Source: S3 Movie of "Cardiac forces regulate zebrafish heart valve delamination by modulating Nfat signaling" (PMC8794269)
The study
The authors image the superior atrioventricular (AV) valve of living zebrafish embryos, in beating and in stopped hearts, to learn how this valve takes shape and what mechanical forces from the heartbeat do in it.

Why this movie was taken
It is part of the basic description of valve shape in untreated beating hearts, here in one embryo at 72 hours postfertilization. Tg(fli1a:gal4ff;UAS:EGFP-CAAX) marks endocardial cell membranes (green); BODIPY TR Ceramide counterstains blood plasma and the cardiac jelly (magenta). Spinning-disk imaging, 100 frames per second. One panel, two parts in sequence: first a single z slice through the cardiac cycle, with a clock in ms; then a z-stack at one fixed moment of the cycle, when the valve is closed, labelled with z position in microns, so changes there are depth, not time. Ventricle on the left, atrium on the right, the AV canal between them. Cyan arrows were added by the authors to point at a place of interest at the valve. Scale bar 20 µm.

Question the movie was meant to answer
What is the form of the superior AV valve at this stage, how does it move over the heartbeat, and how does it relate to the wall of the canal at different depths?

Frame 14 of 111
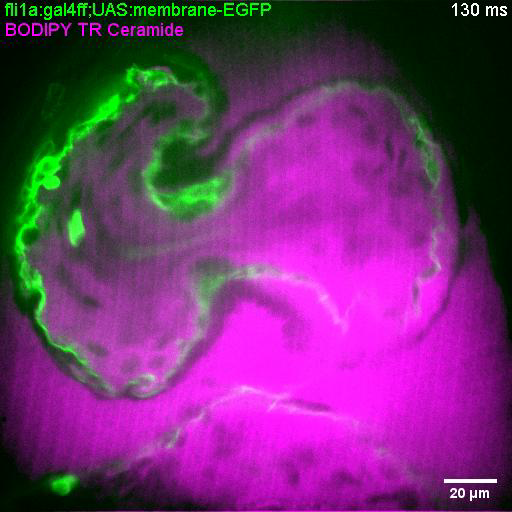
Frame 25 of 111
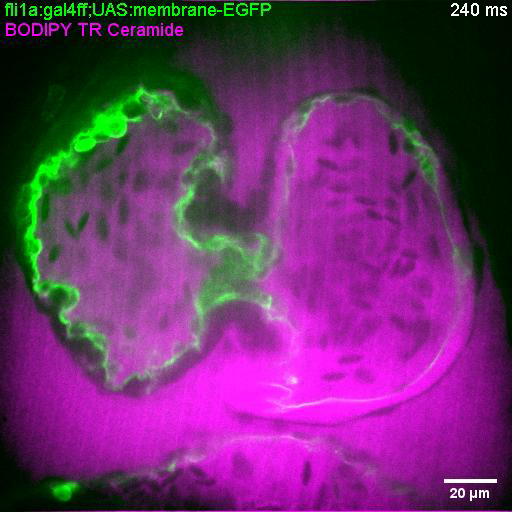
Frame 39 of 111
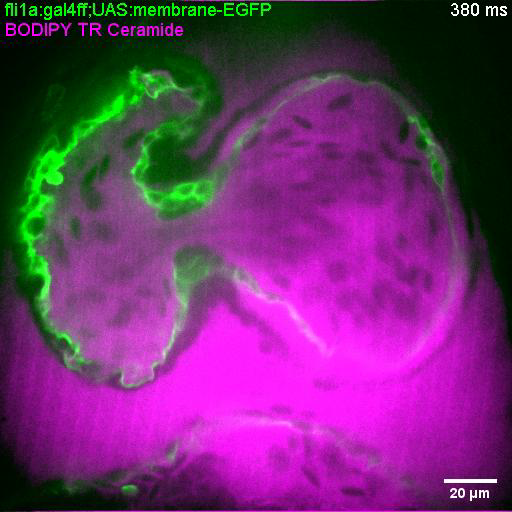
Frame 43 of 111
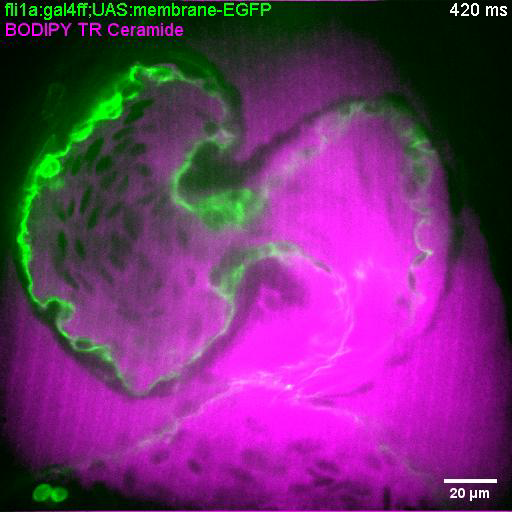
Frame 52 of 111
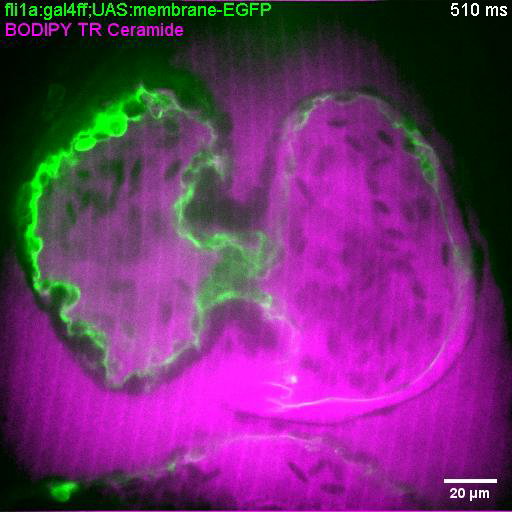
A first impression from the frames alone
The superior valve's pocket changes size with each beat and is largest just before opening. The frames show no clear pocket at first contact (about 170-180 and 440 ms). It returns during the sealed phase, is sharply enclosed at about 270-280 and 540-560 ms, and narrows to a slit as the tissue folds up (about 340-370 and 620-650 ms). Inference: the pocket refills while the ventricle is contracting. It could take in blood through a ventricular-side opening under systolic pressure, or it could be jelly that is squeezed and recoils. If blood is pumped in, each beat could help pry the cushion off the wall before a free leaflet exists. Tilting of a fixed-volume pocket through the plane would look similar.

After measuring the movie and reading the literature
Space behind a forming heart valve reshapes each beat
In one three-day-old zebrafish, a small dye-filled space seen behind the forming valve in one optical slice grows while the valve is shut and shrinks as it opens, in each of the beats filmed; it is more likely jelly at the valve's hinge, or the slice moving, than blood being pumped in.

What could not be tested comes first. This is one embryo in one optical plane; there is no gated 4D volume and no marker that tells jelly from plasma. So a change of volume, its contents and its cause remain open.

What is seen: the beat lasts 27 frames. At first contact no pocket is visible, though those frames are blurred. Over the sealed phase the distance from muscle to the endocardial arch grows from 4.4-4.6 to 8.9-9.1 µm in 3 of 3 filmed passages. The closed area then falls to 0.38-0.49 within two frames as the valve lifts, again 3 of 3. The maximum is just before or at the start of opening. The reader's timing holds in this plane.

What the space is: probably not the gap the authors' arrow marks. In the z-stack taken at the same phase, little membrane separates pocket from muscle in 5 of 5 slices from 32 to 40 µm, while a barrier stands toward the ventricle. That fits hinge jelly under the endocardium. In the 76 hpf sham heart the two spaces lie side by side, judged by eye. Against this, the asymmetry vanishes at 26 µm and is weak at phase +3, the dark muscle biases the measure, and arrows disturb some slices. The dye stains both fluids; pocket red is above cells and below plasma. I put hinge jelly at 55% and the authors' blood gap at 30%.

Real change or moving slice? Not settled. The valve and upper ventricle drift through the plane by several microns, while the inferior cushion and atrium hardly do. The valve best matches 25.8 µm at early closure, and the caliper is also low at 24-28 µm (1.5-4.2 µm, partly threshold failure). Slices at 30-40 µm never read that thin. Drift is therefore a serious contributor.

Repeat: a similar hinge space is clear in 1 of 4 other movies opened, the sham heart, and there it is largest early in closure, not late. So the late peak may belong to this embryo or plane.

Blood prising an unsplit cushion fails on its premise: the authors call this a newly formed leaflet, with contact left only at 22-30 µm. They already report that layers separate during each heartbeat (S4, S6 captions) and show stacked against gapped valves (Fig 1E). What remains beyond the paper is a phase curve and a tentative assignment to hinge jelly. Jelly changing shape through the beat is a known subject (PMC6463132, abstract only).

Verdict: a real periodic change in section; blood pumping poorly supported; cause untested; low to modest interest.

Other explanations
(1) Through-plane motion or tilt of a pocket of fixed volume: about 55% as a major contributor, compatible with either identity, and not excluded. FOR: best-matching z drifts 36.6 to 29.5 µm (upper ventricle, frames 24-31) and 25.8 to 32.9 to 28.1 µm (valve, frames 19-32). The valve window matches z=25.8 µm for frames 19-22, exactly when the pocket is thin, and the caliper on slices z=24-28 reads only 1.5-4.2 µm; some of these are probably threshold failures on the bright ring, but they mean drift cannot be ruled out. The sharp ring at frames 30-32 resembles slices z=26-30. AGAINST: inferior cushion and atrial top stay near 31-33 µm from frame 23 on; height over z=30-40 at fixed phase is 8.0-11 µm; the z=26 slice shows a ringed space, which frames 19-22 do not. (2) The pocket is the authors' delamination gap filling passively with ventricular blood: about 30%. FOR: authors mark a gap here with contact only at z=22-30 µm; a darker corridor leads to the ventricle at z=36-38 (barrier 0.31-0.35); a muscle-side rim exists at phases +1 to +3. AGAINST: barrier asymmetry; red below plasma (blur could lower it). (3) Inside of one hinge cell: about 10-15%. FOR: complete ring at z=26-28, size 8-10 µm. AGAINST: red brighter than neighbouring cells. (4) Blood prising an unsplit cushion: under 5%; the authors class this valve as a newly formed leaflet.

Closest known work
Nearest opened: PMC8794269 (source). Same: layers separate and valve cells are compressed within each beat. Left as new: a phase curve for this pocket in one embryo, and a tentative assignment to hinge jelly. PMC6463132 (NOT opened; abstract): review covering 'morphological dynamics of CJ during the cardiac cycle' in the tubular heart; same kind of phenomenon, earlier stage. PMC11266798 (passages read): zebrafish AV canal matrix volume constant 48-98 hpf, over development and not within a beat. PMC13025464 (passages read): review of sinus formation and forces; no within-beat pocket measure in the passages seen. PMC2773122 (passages read): reversing flow and leaflet invagination; no pocket.

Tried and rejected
Ceramide channel from ventricle to pocket: rejected, red detail follows green membranes and shows compression blocks. Basin area for the whole cycle: rejected, no muscle-side rim before phase +1. Caliper at phases +2/+3 and on slices z=24-28: unreliable, thresholds catch the rim. z matching before frame 23: low scores (0.65-0.91) and landmarks that disagree, so no z correction was made. Barrier measure on S6: not run.

